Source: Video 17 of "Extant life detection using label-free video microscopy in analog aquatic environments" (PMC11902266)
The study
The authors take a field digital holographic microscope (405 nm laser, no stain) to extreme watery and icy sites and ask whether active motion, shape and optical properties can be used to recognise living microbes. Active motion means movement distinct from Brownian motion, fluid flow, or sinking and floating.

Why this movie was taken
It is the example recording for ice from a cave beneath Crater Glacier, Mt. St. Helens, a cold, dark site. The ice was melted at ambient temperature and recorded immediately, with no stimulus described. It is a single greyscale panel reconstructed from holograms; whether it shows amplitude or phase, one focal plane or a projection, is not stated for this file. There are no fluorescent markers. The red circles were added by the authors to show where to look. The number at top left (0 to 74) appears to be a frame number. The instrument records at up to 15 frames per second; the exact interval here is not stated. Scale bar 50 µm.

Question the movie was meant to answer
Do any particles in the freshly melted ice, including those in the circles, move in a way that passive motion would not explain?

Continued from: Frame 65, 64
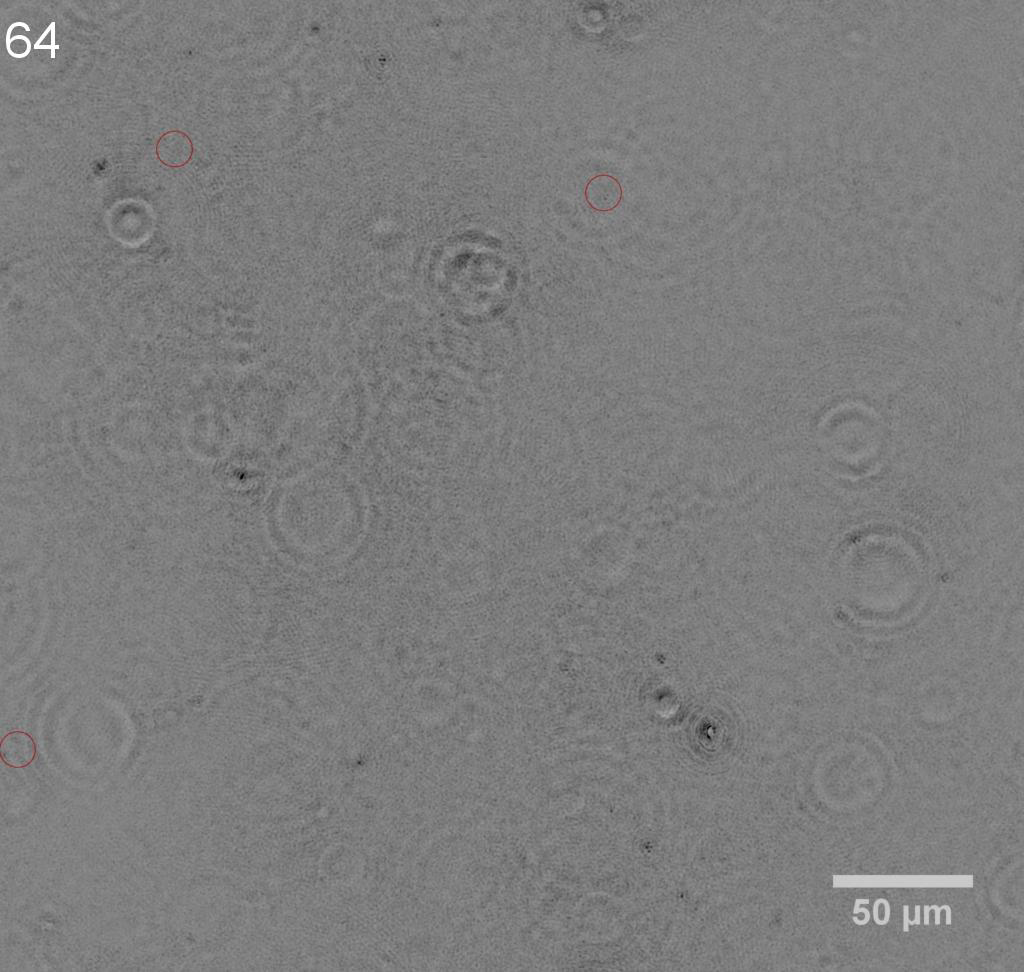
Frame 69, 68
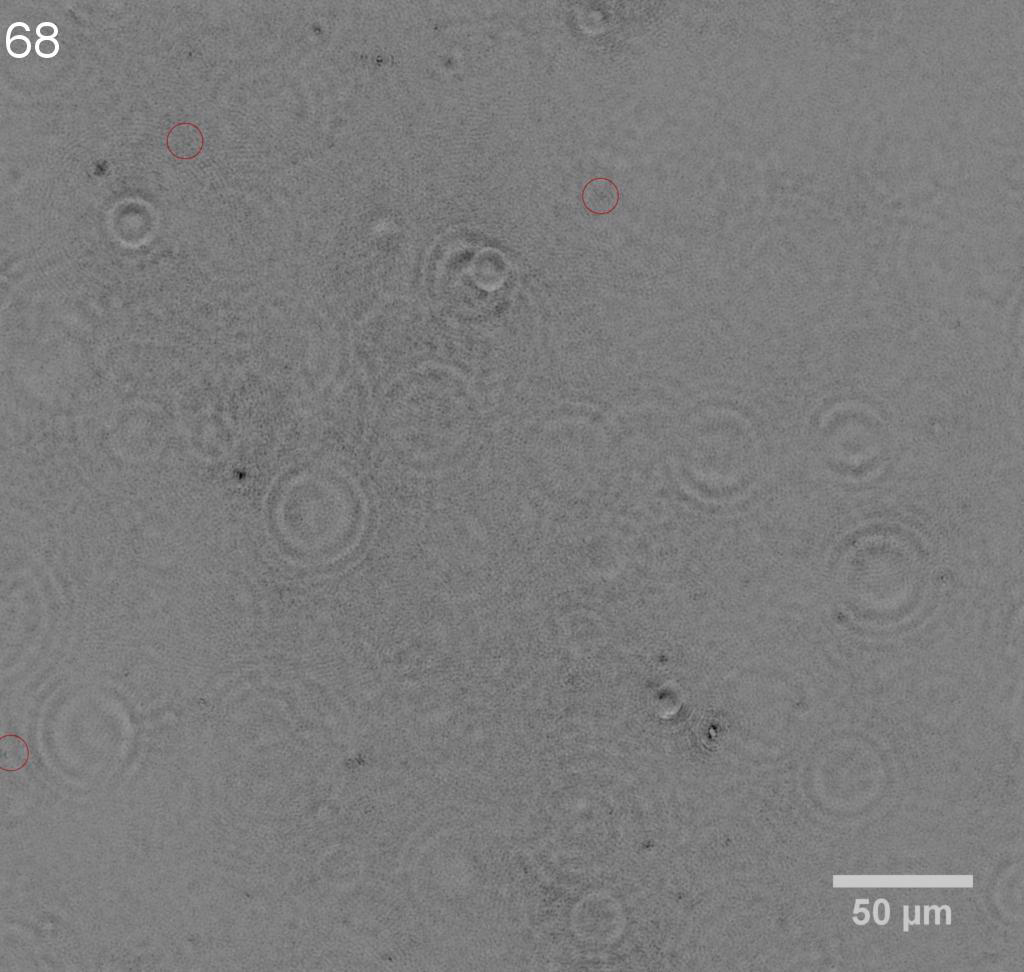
The target above the small ringed body is still running back the way it came, as a cell with working motors would. It covers about 4.7 µm in four fairly regular steps on nearly its last heading, easing from about 1.5 to 1.2 µm per frame. The dark speck closest to it shifts under 0.5 µm, and the ringed body about 0.5 µm.

The third target creeps about 1.5 µm on the course it has kept for some twenty frames, almost opposite to the first since the first reversed. Holding one heading that long is hard to blame on Brownian jitter, but a slow current at its depth would do the same. Most specks move around 1 µm or less; one compact body near the lower right drifts nearly 2 µm, so weak, uneven flow persists. No body stands out inside the third circle.

The lower-left target covers nearly 3 µm on its way out of the field, so its sideways travel is visible after all. It roughly shares the third target's heading, leaving sheared flow at their depths possible.

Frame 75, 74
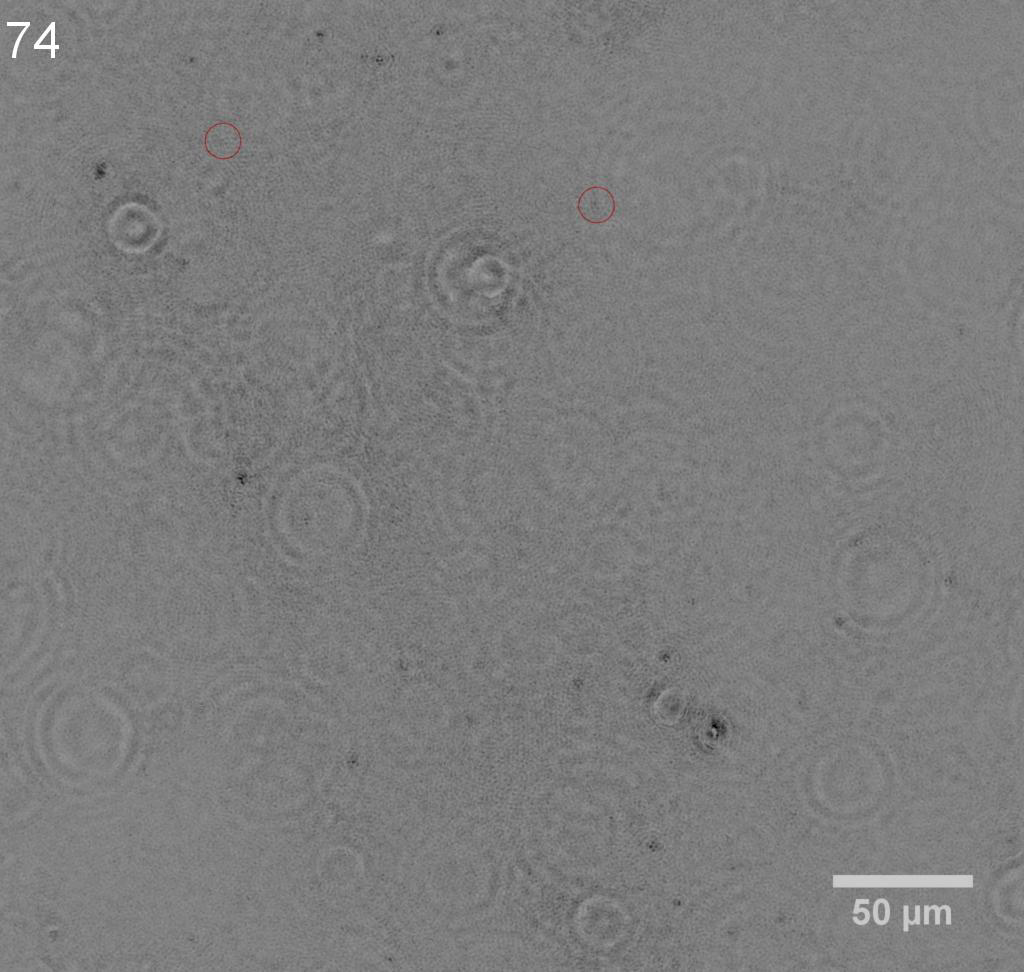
The target above the small ringed body ends with a strong run, as a cell whose motors kept or regained full thrust would. It covers nearly 14 µm in six frames, picking up from roughly 1.4 µm in the first step to 2–3 µm in later ones, while holding a nearly straight course. That matches or slightly exceeds its early pace, but in the opposite sideways direction, so whatever slowed it midway was reversible. Swinging back into the focal plane could also raise its apparent speed. The ringed body and the closest speck shift only about 1–2.5 µm, mostly crosswise, so visible drift explains little of this run.

The third target covers a little over 3 µm, largely along a drift that carries the two ringed bodies about 2 µm, so its own share is small here. It never reversed, and its slow, one-way travel stays easier to explain by flow than the first target's path. The lower-left target has left the field.

Overall, the first track, with its turns, reversal, changing pace and independent course, best supports active swimming in freshly melted ice; unseen flow at its depth remains untested.

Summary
The meltwater carries a few probable swimming cells among many specks and grains without directed travel of their own. In open water, a flagellated cell can sustain directed travel only while its motors push; passive particles jitter, sink or follow the flow. After an early common shift (0–1), many specks barely move, while some slide slowly back and forth along one axis, by as much as about 11 µm over some 30 frames, so weak, uneven flow is present.

The first target, beginning left of the large ringed body, travels steadily (1–9), turns by more than 90° near 12 and then runs about 36 µm between 20 and 43. Between 43 and 44 it abruptly slows and stays slow until about 58. At 57–58 it turns sharply, bends again near 61 and ends about 24 µm back the other way, at up to nearly 3 µm per frame. The lower-left target covers about 44 µm by 57, then leaves the field. The third covers about 34 µm in all; it bends near 49 but never reverses.

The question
Partly answered: yes for one target, possibly for two more. The first target's turn, long run and late reversal are hard to explain by Brownian motion, settling or steady flow. In other icy samples, reversals and travel against the drift were what set bacterial swimming apart (PMC4728210). The lower-left and third targets also outrun every passive particle measured over the same stretches, but both keep one general heading. Moreover, all three targets bend together at 48–51, and their motion along the drift axis rises and falls together, so they probably share some unseen flow at their depth. A body is convincing only in the third circle (about 53–60), so the case leans on the authors' tracking, which includes one suspicious joint jump (12–13). Unknown frame interval leaves true speeds uncertain, and the movie has no killed control.

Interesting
1. The first target drops to about 40% of its pace (44–57), then reverses and speeds up. This could be wall contact, a run-reverse swimming pattern or an excursion in depth. Bacteria do slow beside walls (PMC12423643). I am fairly sure of the slowdown and reversal, unsure of the cause. Three-dimensional tracks from the same holograms would separate these.

2. The three targets keep distinct paces from 31 to 39 (about 1.8, 1.2 and 0.75 µm per frame). They may be different species, or cells recovering unequally from freezing. Confidence is moderate for the difference, low for the cause. Tracking many cells at intervals after melting, with a motor-inhibiting ionophore as control, then sequencing, would help.

3. The lower-left and third targets lean the same way for most of the movie, as the first does until 57, and all three bend together near 50. Slow flow at their depth is the simpler guess; a response to light or a chemical gradient is speculative. Killed cells or beads at matched depths would test flow; changing the illumination would test a light response.

